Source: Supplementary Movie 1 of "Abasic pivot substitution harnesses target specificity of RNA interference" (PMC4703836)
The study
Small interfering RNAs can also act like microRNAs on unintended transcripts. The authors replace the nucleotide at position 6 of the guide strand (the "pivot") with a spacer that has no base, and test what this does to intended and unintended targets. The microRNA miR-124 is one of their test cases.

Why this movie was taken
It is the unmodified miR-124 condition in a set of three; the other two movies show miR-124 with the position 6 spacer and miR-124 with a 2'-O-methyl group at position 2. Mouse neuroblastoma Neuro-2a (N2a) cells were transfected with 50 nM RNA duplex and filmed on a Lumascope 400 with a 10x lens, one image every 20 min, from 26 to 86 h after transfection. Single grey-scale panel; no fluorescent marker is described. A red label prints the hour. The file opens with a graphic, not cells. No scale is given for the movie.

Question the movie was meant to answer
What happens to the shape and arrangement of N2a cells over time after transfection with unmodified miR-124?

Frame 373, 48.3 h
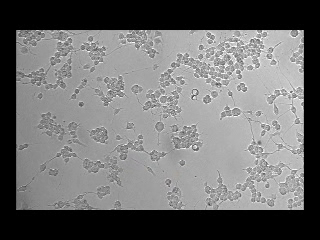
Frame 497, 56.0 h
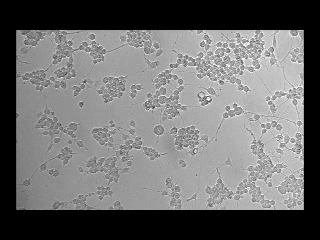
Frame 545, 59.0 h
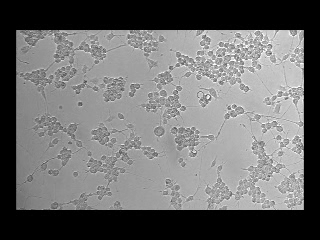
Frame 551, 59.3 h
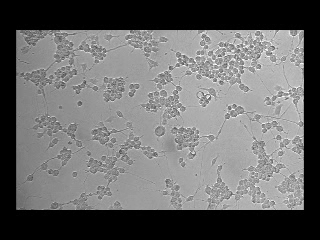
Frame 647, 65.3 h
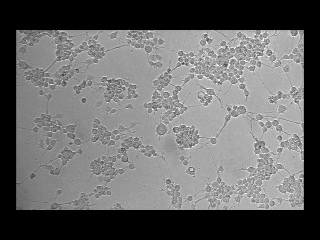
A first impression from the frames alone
Process-bearing, even network-tethered, Neuro-2a cells still round up and divide, and the daughters regrow processes within 1-2 h. As recorded in the notes, cells with clear processes round up, become doublets and give elongated, process-bearing daughters. One such cell was held by a link to an aggregate when it divided. Neuronal differentiation is usually expected to end cycling, and miR-124 is regarded as pro-neuronal, so outgrowth here seems uncoupled from cell-cycle exit. The fast regrowth suggests that daughters inherit a polarised state (inference). These cells may instead have taken up little duplex and be extending processes spontaneously.

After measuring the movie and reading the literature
Neuroblastoma cells with short processes still divide
In a film of mouse neuroblastoma cells given miR-124, three of five checked dividing cells clearly drew in short processes, split and gave drawn-out daughters; cells given the inactive miR-124 also go from process-bearing to dividing, so the film does not tie this to miR-124.

The tests that would decide this were not possible: the cells carry no duplex label or cell-cycle marker, and no usable division rate could be obtained. What follows is about a handful of watched cells.

The observation holds in part. Removing repeated frames recovers 181 images, exactly 26-86 h at 20 min, with under 1 px residual drift. Five of six named events are divisions; the 54 h event left of the large round cell was not found. In three of the five the whole sequence is clear by eye. A spiky cell near 46 h, a stellate cell near 54 h and a spindle cell near 58 h round up, split into two lobes and give at least one drawn-out daughter about 0.7-2.3 h later. At 73 h a cell on thin strands divides; the strands remain, one daughter stays and the other leaves. At 83 h processes are unclear before and after. Aspect ratio confirms rounding in four events but does not establish regrowth, because joined pairs and a stalk distort it.

The interpretation is not supported. In the position 6 spacer movie, where miR-124 is reported to have lost its outgrowth effect, two stellate mothers divide at about 32 and 34-35 h and two polygonal neighbours at 48-49 h. So a process-bearing cell entering mitosis does not need active miR-124. This does not cover the second half: control daughters mostly turned flat or polygonal and looked less spindle-like than miR-124 daughters. That difference goes against a full match, but it rests on few cells and on different times and crowding. Nor was equal frequency shown: the shuffled draw gave 3 of 18 such divisions in the spacer movie, 1 of 18 with miR-124 and 0 of 18 in the faint 2'-O-methyl movie, and is not a rate.

In the three clear cases the mothers' processes were short, as in motile cells. Two cells on long strands showed no division in sparse sampling over about 25 h, but both may be unhealthy. Inherited polarity is untested; simple respreading would look the same.

Retraction at mitosis with regrowth by both daughters is known in human neuroepithelium, and inheritance of a septin-marked site is cited for sensory neuron progenitors. Retinoic acid with low serum does reduce N2a proliferation, so stronger differentiation may behave differently. The passages, Fig. 6 and Supplementary Fig. 11 report outgrowth, not division. The likely reading is ordinary division of a cycling line. The strand-linked division remains one open event.

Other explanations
(a) Active miR-124 drives outgrowth without cell-cycle exit in the same cell: about 15%. For: event 4 lies on strands at 73 h; daughters look more spindle-like than in 6pi. Against: short processes in the 3 clear events; control mothers also bear processes and divide. Two cells on long strands (x219,y84; x75,y70) showed no division in sheets sampled every 1.3 h over 59-85 h, but there are only two and both are dark, possibly unhealthy.
(b) The dividing cells carry little duplex: compatible with the leading account, untestable without a label; no probability can be measured.
(c) Chance meetings: under 3% for the four zoomed events that follow rounding of one tracked cell (46, 54, 58, 73 h).
(d) Splice, drift or focus artefact: under 2%.
(e) Daughters inherit a polarised state: cannot tell. Generic respreading predicts the same timing, and process sites cannot be traced at 320x240.

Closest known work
NEAREST: PMC5290330 (opened). Human neuroepithelial cells retract their basal process at mitosis (40/40) and both daughters regrow one, with a growth cone. Same: retract, divide, regrow in neural-lineage cells. Differs: tissue progenitors, labelled cells. Left as new: only that the sequence is seen in 3 N2a cells of a miR-124-transfected culture, plus one division on a strand of unknown owner.
PMC8451944 (opened): review citing Boubakar et al. 2017 (not opened): progenitors of dorsal root ganglion neurons lose polarity before division and daughters extend a process from an inherited septin-rich domain. Same idea as inherited polarity; here there is no marker.
PMC6282191 (opened): N2a in 0.1% serum plus retinoic acid show neurites with arrest and low proliferation. A different inducer.
PMC3521006 (opened): time-lapse of mitosis in neuroblastoma lines scored on nuclei; the passages read do not cover processes.
Solomon's work on sister neuroblastoma cells is a recalled lead only: not retrieved.

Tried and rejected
Automatic mitosis count: the first threshold missed all 5 known events; a lower one flagged 2441, 3179 and 2719 blobs and still missed the 58 h event. No rates are given. It was used only to draw 18 isolated candidates per movie, shown shuffled and decoded in a check. This was not truly blind: contrast differs between movies, and I was the only scorer.
Foreground area as a growth measure (0.47 to 0.77 in miR-124, 0.56 to 0.91 in 6pi, 0.36 to 0.77 in 2me) shows no smaller fold increase with miR-124 than with 6pi, but clumping and saturation make it unusable either way.
Aspect ratio as a measure of regrowth: rejected because joined pairs and the stalk inflate it.
Tracing a daughter's process to the mother's site: not possible at this resolution.

